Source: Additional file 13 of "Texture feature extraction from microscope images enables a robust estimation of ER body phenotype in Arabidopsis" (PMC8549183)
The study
The authors develop a way to measure the shape, texture and movement of ER bodies, spindle-shaped compartments about 5 to 10 µm long derived from the endoplasmic reticulum, in confocal images of Arabidopsis thaliana seedlings, and apply it to wild type and several mutants.

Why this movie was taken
It is one of a set of time-lapse movies, one per genotype. This one shows the meb1-1 meb2-1 double mutant, which carries mutations in two ER body membrane proteins, MEB1 and MEB2. The view is the cotyledon epidermis of a seedling expressing ER-targeted GFP. Single panel; each frame is a z-stack merged into 2D by maximum contrast projection. Red: cell walls stained with propidium iodide. Green: ER bodies at the current time point. Blue: ER bodies at time 0, added to every frame as a reference, so green and blue in the same place look cyan. The related figure covers 10 s; the movie's own frame interval and scale are not stated, and no clock or scale bar is visible.

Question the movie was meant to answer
Do the ER bodies change position over time in this mutant, and if so, by how much?

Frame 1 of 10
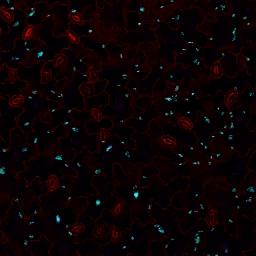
The cotyledon epidermis is a sheet of interlocking, lobed pavement cells with stomata set among them, each a pair of guard cells around a pore; propidium iodide outlines their walls. The pavement cells carry ER bodies, compartments continuous with the ER that here hold ER-targeted GFP. In other work on Arabidopsis, these bodies store β-glucosidases such as PYK10, kept apart from glucosinolate substrates in the vacuole until damage mixes them, as a defence against herbivores (PMC6959254). Myosin XI motors, which run on actin, drive ER streaming in plant cells (PMC4033215) and probably carry ER bodies along through the thin cytoplasm around the vacuole.

MEB1 and MEB2 sit in the ER body membrane and resemble iron and manganese transporters; earlier work found ER bodies of near-normal number and shape in the double mutant (PMC3947992). The experiment asks how far the bodies travel without normal copies of both.

The double mutant here has many ER bodies: short rods and specks scattered through pavement cells, often near walls, plus larger, irregular patches that may be several bodies clustered or overlapping in projection. They are unevenly distributed, and the guard cells appear largely free of them. Current and reference signals coincide almost everywhere, as expected at the starting point, so this frame records position only. Motion will appear as separation of the two signals.

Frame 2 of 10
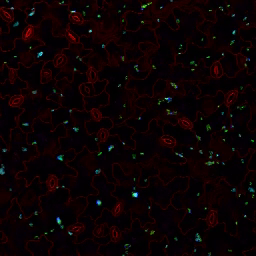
ER bodies in the double mutant are being carried through many pavement cells, so functional MEB1 and MEB2 are not required for movement itself. Only about a third of the area that bodies occupied at time 0 is still occupied, while the walls and stomata stay put, which rules out whole-tissue drift. An arc of bodies in a lower pavement cell has largely left its starting place, and on the right several bodies now form a tight row.

Mobility is uneven. About half of the starting area is still occupied in the left-hand cells but only about a quarter on the right, and the largest patches shift by only a fraction of their own width. This probably reflects local differences in actin–myosin XI streaming, with large or crowded bodies harder to move or held in slower cytoplasm, though the movie labels neither actin nor myosin. The reference is nearly lost at most sites that bodies have left, bright ones included, so the overlay alone understates movement. Without a known interval or a wild-type comparison, speed and any mutant effect remain open.

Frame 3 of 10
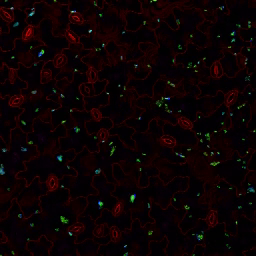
Streaming now carries some of the large patches too, so size or crowding does not by itself hold bodies in place. In the lower-left pavement cells, one patch has moved about its own width toward the neighbouring stoma and now looks like a loose group of small bodies. Another, below a stoma near the centre, has become a string of short rods. Both fit clusters of ER bodies being pulled apart or rearranged, although bodies sliding past each other at different depths would look similar in projection.

Neighbouring patches move in different directions while the walls stay fixed, so each cell, or each strand of cytoplasm, probably has its own flow, presumably driven by actin and myosin XI. Small bodies on the right have rearranged again. Several bodies on the left still overlap their time-0 positions, perhaps in slow cytoplasm or tethered. Location clearly matters, since small bodies overlap their starting sites more often on the left than on the right. Size may matter as well: large patches still overlap theirs more often than small bodies do, although a large patch must also move farther to clear its own outline.

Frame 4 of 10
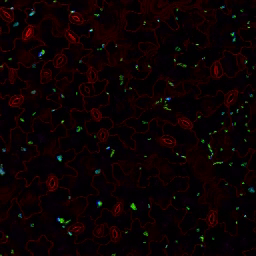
Streaming in the right-hand pavement cells is now drawing ER bodies into files. Scattered bodies there have lined up end to end along a curve, and a compact patch just below has become a thin row. Loose groups near the centre and beside the upper-right stoma have also become short strings. Files like these would form if bodies were drawn along shared tracks or squeezed into narrow cytoplasmic strands, probably along actin bundles, though neither is labelled.

Clustering looks reversible: the string below the central stoma has shortened, and bodies higher up have gathered into two small patches. The large patch beside a lower-central stoma has moved roughly its own length down, still compact, so large groups can travel without breaking up. Many bodies on the left still overlap their starting positions, supporting location-dependent mobility. The reference's visibility varies between frames, so displacement is safer to judge from successive positions than from the overlay alone.

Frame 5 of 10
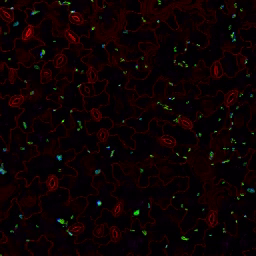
The files of ER bodies in the right-hand pavement cells have come apart within one interval, so alignment there is transient. The curved file is gone, leaving a compact patch near its lower end, while the row below is shorter and displaced away from it, and small bodies now lie scattered above. Bodies probably line up only while streaming draws them along a shared strand, then bunch or disperse as flow changes; this fits remodelling actin bundles better than lasting attachment between bodies. Individual identities cannot be followed across this step.

The large lower-central patch has travelled about another body-length, still compact. Having passed alongside its neighbouring stoma it is now drawing away from it, which suggests sustained carriage. A loose group near the upper centre has vanished and others have appeared elsewhere, through fast transport or movement in depth. Several left-hand patches still overlap their time-0 positions, so slow and fast regions persist side by side in this mutant.

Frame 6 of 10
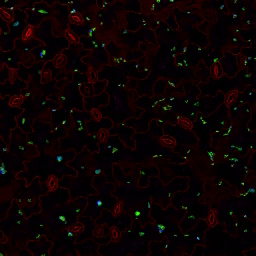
Streaming in the mutant looks intermittent: the large lower-central patch, which had been travelling, has almost stopped and remains compact. My reading of sustained carriage was therefore too strong; stop-and-go transport fits better, perhaps because its link to moving actin or ER strands is temporary.

Elsewhere ER bodies keep regrouping. In the right-hand pavement cells, a new short, curved file has formed and other bodies have joined into rows, while the compact patch beside them has spread into a wedge. Near the centre, bodies have split into an arc and a separate cluster. Alignment thus recurs after files disperse, as expected if flow repeatedly gathers bodies along changing strands.

Clusters have also appeared beside time-0 positions in a lower-central cell and an upper-left one. Arrival of other bodies would explain this as well as return of the originals, so overlap alone does not prove immobility. Several left-hand patches, however, have stayed put from frame to frame.

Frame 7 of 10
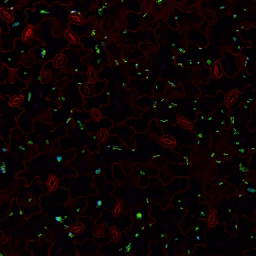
Streaming has redistributed ER bodies in the right-hand pavement cells: the wedge-shaped group has broken up, leaving a few separate rods, and the rows and curved file beside it are gone. Small clusters now form a loose column farther toward the right side of this area, so the bodies were probably swept along a strand there, although individual bodies cannot be matched across the step. The arc near the centre has also split into separate groups.

Lower down, the cluster that had sat beside its time-0 position has vanished, and a new group has appeared in the region below the large compact patch. Whether the two are the same bodies is uncertain, but the loss shows that a cluster near its starting place can still be mobile. The large patch itself has crept only slightly, in keeping with stop-and-go transport. Another patch, near a lower-left stoma, has shifted back onto its reference, so net displacement underestimates distance travelled. Several left-hand patches remain in place.

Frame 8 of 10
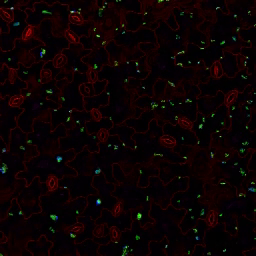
Streaming keeps redistributing ER bodies in the right-hand pavement cells, but neighbouring bodies respond differently. The cluster beside the upper-right stoma has gone and several short rods now lie above it, while the loose column farther right has thinned and scattered. Near the centre, separate groups now form a broken row, another passing alignment. Yet a slanted rod just above that row, and a small group along a nearby wall lobe, have barely moved. Mobility therefore differs within short distances, so my left-versus-right contrast was too coarse; strand-by-strand flow or local tethering, perhaps to ER at the cell cortex, would explain this better.

On the left, the elongated body beside a stoma has left its place, and the patch near the lower-left stoma has slid off its time-0 position by roughly its own width. Two compact patches nearby still overlap theirs. The large lower-central patch remains paused, extending its stop-and-go pattern.

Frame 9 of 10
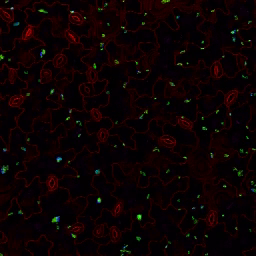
Streaming has dispersed the broken row of ER bodies near the centre: only a few bodies remain along it, and a slanted pair now lies below and to one side. These may be bodies from the row, but the step is too large to match them. The short string below the central stoma has become a small arc closer to the guard cells, as though its bodies had been drawn along a bending strand. Farther right, a cluster has spread into two adjoining groups.

Within the same region, the slanted rod above the former row and several bodies near walls have hardly moved, which supports strand-by-strand flow or local tethering over one uniform current. The patch near the lower-left stoma has slid partly back onto its time-0 position, its second such return, so it probably shuttles within a limited area. Two compact left-hand patches still overlap theirs, and the large lower-central patch remains nearly still, so its pause has now lasted several frames.

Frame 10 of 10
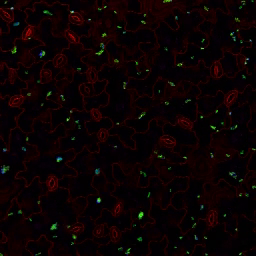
Streaming is still moving ER bodies at the end of the movie, and the patch near the lower-left stoma has now travelled about its own length, clear of its time-0 position. I suggested it shuttled within a limited area; this larger step loosens that limit. The large lower-central patch has shifted by less than half its width, partly reversing its earlier course without coming closer to its neighbouring stoma, and has lengthened, so its pause was not complete arrest.

The arc below the central stoma has split into two groups, and the slanted pair near the centre has closed into one short line. A group at the upper-left edge has vanished while another has appeared nearby, possibly the same bodies carried along a strand. Two compact left-hand patches still overlap their references.

ER bodies in *meb1 meb2* therefore do change position: only about a tenth of the area they occupied at time 0 is still occupied. Displacement ranges from almost nothing to several body lengths, probably according to local streaming and tethering. Whether losing MEB1 and MEB2 alters that range needs wild-type tracks and a known interval.

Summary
Pavement cells of the *meb1 meb2* cotyledon contain many ER bodies, derived from an ER whose streaming is known from other work to be driven by myosin XI (PMC4033215). Here the bodies keep changing position while walls and stomata stay fixed, so they move within cells. Times are frame numbers because the interval is unknown.

Bodies start on their reference positions (frame 1), and many have left them by frame 2. Large patches shift or loosen by frame 3. Right-hand bodies form files in frame 4 that disperse in frame 5, and other alignments form and break up through frame 9. The large lower-central patch travels up to about frame 5, then creeps, ending about three of its own lengths (four widths) away. The lower-left patch moves back and forth before a longer step in frame 10. A few left-hand patches barely move throughout. Intermittent, local streaming combined with tethering would probably explain this mixture, but neither was labelled.

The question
Yes, ER bodies change position in this mutant; the movie shows this clearly but answers "how much" only partly. The share of the time-0 body area still occupied falls to 36% in frame 2, 22% in frame 3 and 9% in frame 10, and falls faster in the right half than the left. Among the few patches that can be followed, net displacement ranges from almost nothing (two compact left-hand patches, frames 1–10) to about three patch lengths (lower-central patch). Small bodies probably go farther, but cannot be matched between frames. Reversals mean net displacement understates path length, replacement by other bodies can mimic immobility, and the reference is nearly lost at most vacated sites.

In the companion wild-type movie occupancy falls faster, to 19% in frame 2 and 2% in frame 10, partly because this mutant field has more large patches. Among small bodies, 38% still overlap their starting sites at frame 2 in both movies, but over all single-frame steps 44% overlap in the mutant and 28% in wild type. The mutant's bodies are thus clearly mobile and, per frame, perhaps somewhat slower. One movie per genotype, marked variation within this field and unknown intervals leave a real effect of losing MEB1 and MEB2 open; speeds need the interval and scale.

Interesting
1. Stationary and mobile bodies lie close together. A slanted rod near the centre hardly moves in frames 4–10 while neighbouring groups rearrange. It could be anchored to cortical ER or lie outside a moving strand. The contrast is clear, the cause uncertain. Faster imaging with actin and ER–plasma membrane contact-site markers, with and without latrunculin B, would test this.

2. Some large patches stay compact while travelling, whereas others loosen into small bodies. Compact ones could be single large bodies or adhering clusters. I am fairly sure of the behaviour, but projection could hide gaps. The companion *meb2* movie shows mostly large, rounded bodies that shift slowly, unlike this double mutant, so seedling-to-seedling variation needs checking before size is tied to genotype. High-resolution stacks, electron microscopy and photobleaching of part of a patch would help.

3. Guard cells appear largely free of ER bodies in frames 1–10, although pavement cells beside them contain many. This could reflect cell-type control of body formation, or weak reporter expression. Confidence is moderate; the few bodies overlying guard-cell edges may belong to neighbours. Guard-cell ER-GFP imaging at higher gain and NAI2 or PYK10 reporters would test it.

